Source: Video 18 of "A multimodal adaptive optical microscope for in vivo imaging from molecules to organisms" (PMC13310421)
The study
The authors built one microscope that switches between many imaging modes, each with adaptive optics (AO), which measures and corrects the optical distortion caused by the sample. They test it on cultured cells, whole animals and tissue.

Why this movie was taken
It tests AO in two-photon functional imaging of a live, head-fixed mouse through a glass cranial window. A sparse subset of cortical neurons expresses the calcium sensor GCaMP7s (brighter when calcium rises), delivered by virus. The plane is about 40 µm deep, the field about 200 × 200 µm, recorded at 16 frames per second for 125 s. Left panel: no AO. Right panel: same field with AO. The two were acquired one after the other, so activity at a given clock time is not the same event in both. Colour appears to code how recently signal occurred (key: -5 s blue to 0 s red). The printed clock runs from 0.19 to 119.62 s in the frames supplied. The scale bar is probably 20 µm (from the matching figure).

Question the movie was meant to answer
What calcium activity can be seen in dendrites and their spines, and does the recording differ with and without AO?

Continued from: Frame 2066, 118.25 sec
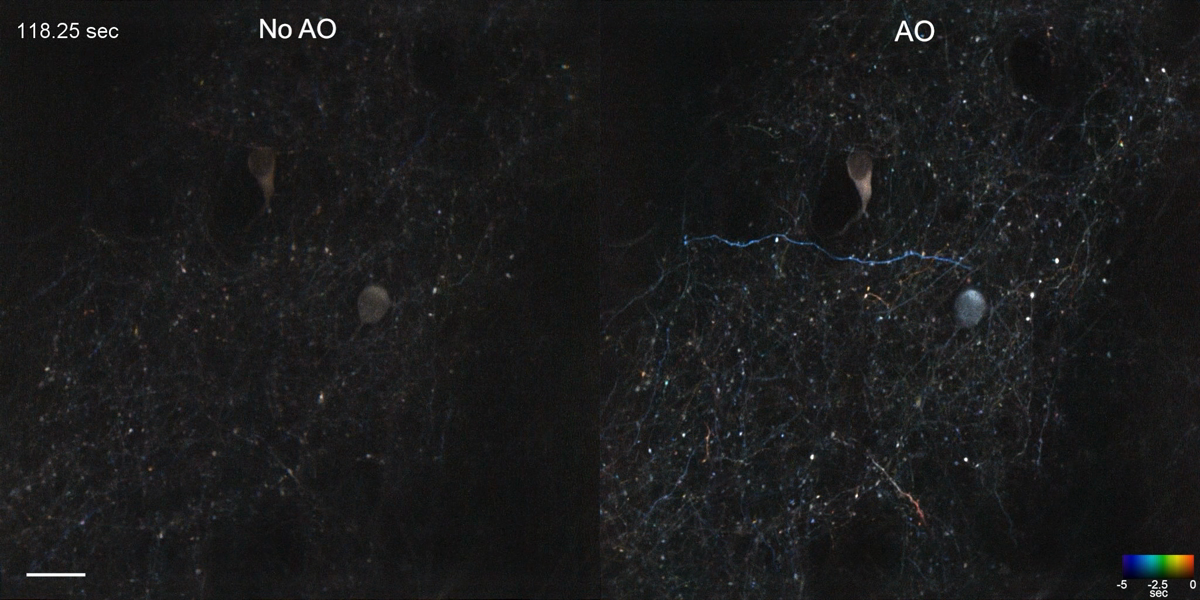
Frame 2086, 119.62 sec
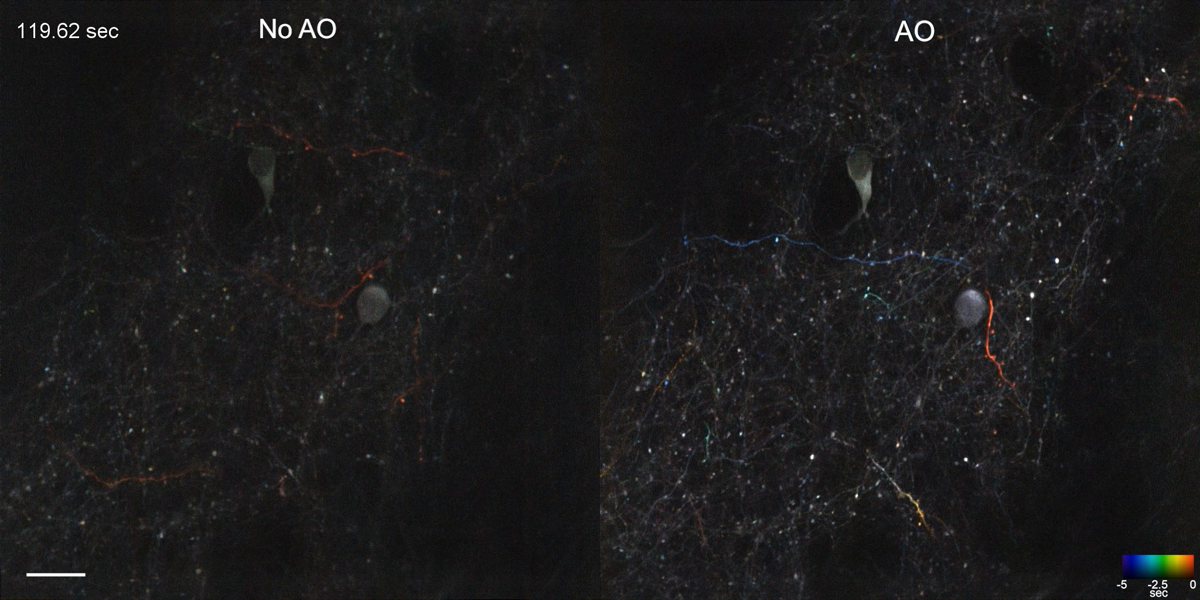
The bright branch beside the round soma fires again while the soma stays quiet, the clearest sign yet that it is a crossing dendrite from another cell. With AO, it starts loading by 118.50 s and is strongly recent along roughly 30 µm by 118.81 s, whereas the soma only ages toward neutral. Side puncta along it, probably spines, share the shaft's timing, so calcium probably entered branch-wide through a dendritic or back-propagating spike. The beaded edge process, over 70 µm away, joins by about 119 s, as it did in each of the branch's earlier strong events. The two are therefore probably tuft branches of one neuron, though tightly shared input remains possible.

In the deep field, the far part of one neurite ages while its neighbouring stretch stays pale, suggesting compartmental entry or overlapping processes. Two other short segments age in matching tints, so they probably fired together. The pear-shaped soma's weak rise ages, and the 95 µm neurite fades without reloading.

Without AO, at least three separate neurites become recent together from about 118.8 s. One reaches the round soma without a somatic rise, so it probably passes by; a single tuft or common input could explain the synchrony.

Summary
Sparse GCaMP7s neurons report calcium entry in shallow cortex, probably layer 1, at three scales: single neurites, cell bodies with their processes, and the wider neuropil. From other work, back-propagating or dendritic spikes load whole branches, whereas single synapses load single spines. With AO, field-wide rises peaked near 12, 21, 33, 43, 50, 55, 58, 89, 108 and 111 s, consistent with intermittent shared drive. The largest, near 58 s, came with a sideways tissue shift of about 0.6 µm, so the mouse probably moved; no comparable jump accompanied the others, although brief or axial motion cannot be excluded. Between them, individual neurites fired separately, as near 25 and 38 s. A long oblique neurite and three distant segments fired together from 54 s and reloaded repeatedly until about 87 s; they are probably tuft branches of one deep neuron. The branch beside the round soma and a distant edge process form a second such pair, loading together near 6, 9, 38, 42, 62, 104, 107 and 119 s while the round soma followed its own schedule (strong rises near 46, 50, 55–58, 87 and 111 s). The branch therefore probably belongs to another cell. Without AO, branch events, somatic rises and field-wide rises (near 11, 53, 78–81 and 94 s, the last partly background) also occurred.

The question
Partly answered. Dendrite-like neurites show brief, branch-wide calcium entry and repeated loading, with a few possible partial activations. Probable spines mostly share their shaft's timing (AO, 27.12, 39.94 and 119.62 s), fitting spikes rather than single-synapse input. Puncta with independent timing (47.12 s) could be spines or axonal boutons, so spine-specific activity is not established. Both recordings reveal long-branch events, but with AO puncta stand about 1.6 to 2.6 times higher above local background, depending on which recording is used to choose them, and fine processes and side puncta separate more clearly. This assumes equal display scaling. Because the recordings were sequential, and the plane may have moved between them, differences in event number or timing cannot be credited to AO; showing a functional gain would need interleaved acquisition and raw fluorescence traces.

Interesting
First, the long oblique neurite and its three partners correlate at about 0.8–0.9 after slow trends are removed, and the bright branch with its edge process at about 0.9, whereas most other neurite pairs stay below 0.3. In mouse visual cortex, sibling tuft branches of layer 5 neurons correlate at about 0.92 and under 3% of events are branch-specific (PMC6974354), so each set is probably one cell's tuft. A thick neurite at the field's margin joined only near 54 and 58 s, peaked slightly late at first, then stayed almost silent; another cell, loss of focus after the 58 s shift, or failed spike invasion could explain it. Confidence is moderate to high for the two tufts, low for failed invasion. Filling one neuron, tracing it in three dimensions and imaging its soma and tuft together would test both.

Second, field-wide events recruited different cells: the pear-shaped soma joined those near 21, 50 and 55 s but scarcely the largest, near 58 s, when the tissue moved. Arousal or movement could gate subsets of inputs. Confidence is low to moderate. Pupil and locomotion tracking, with a calcium-independent fluorophore to measure motion, would test this.

Third, several bright puncta near the round soma stayed nearly constant, within about 10%, through the whole AO recording. They could be boutons with high resting calcium, or autofluorescent granules or indicator aggregates. Confidence is high for persistence, low for cause. Spectral or lifetime imaging, before and after blocking spikes with tetrodotoxin, could separate these.

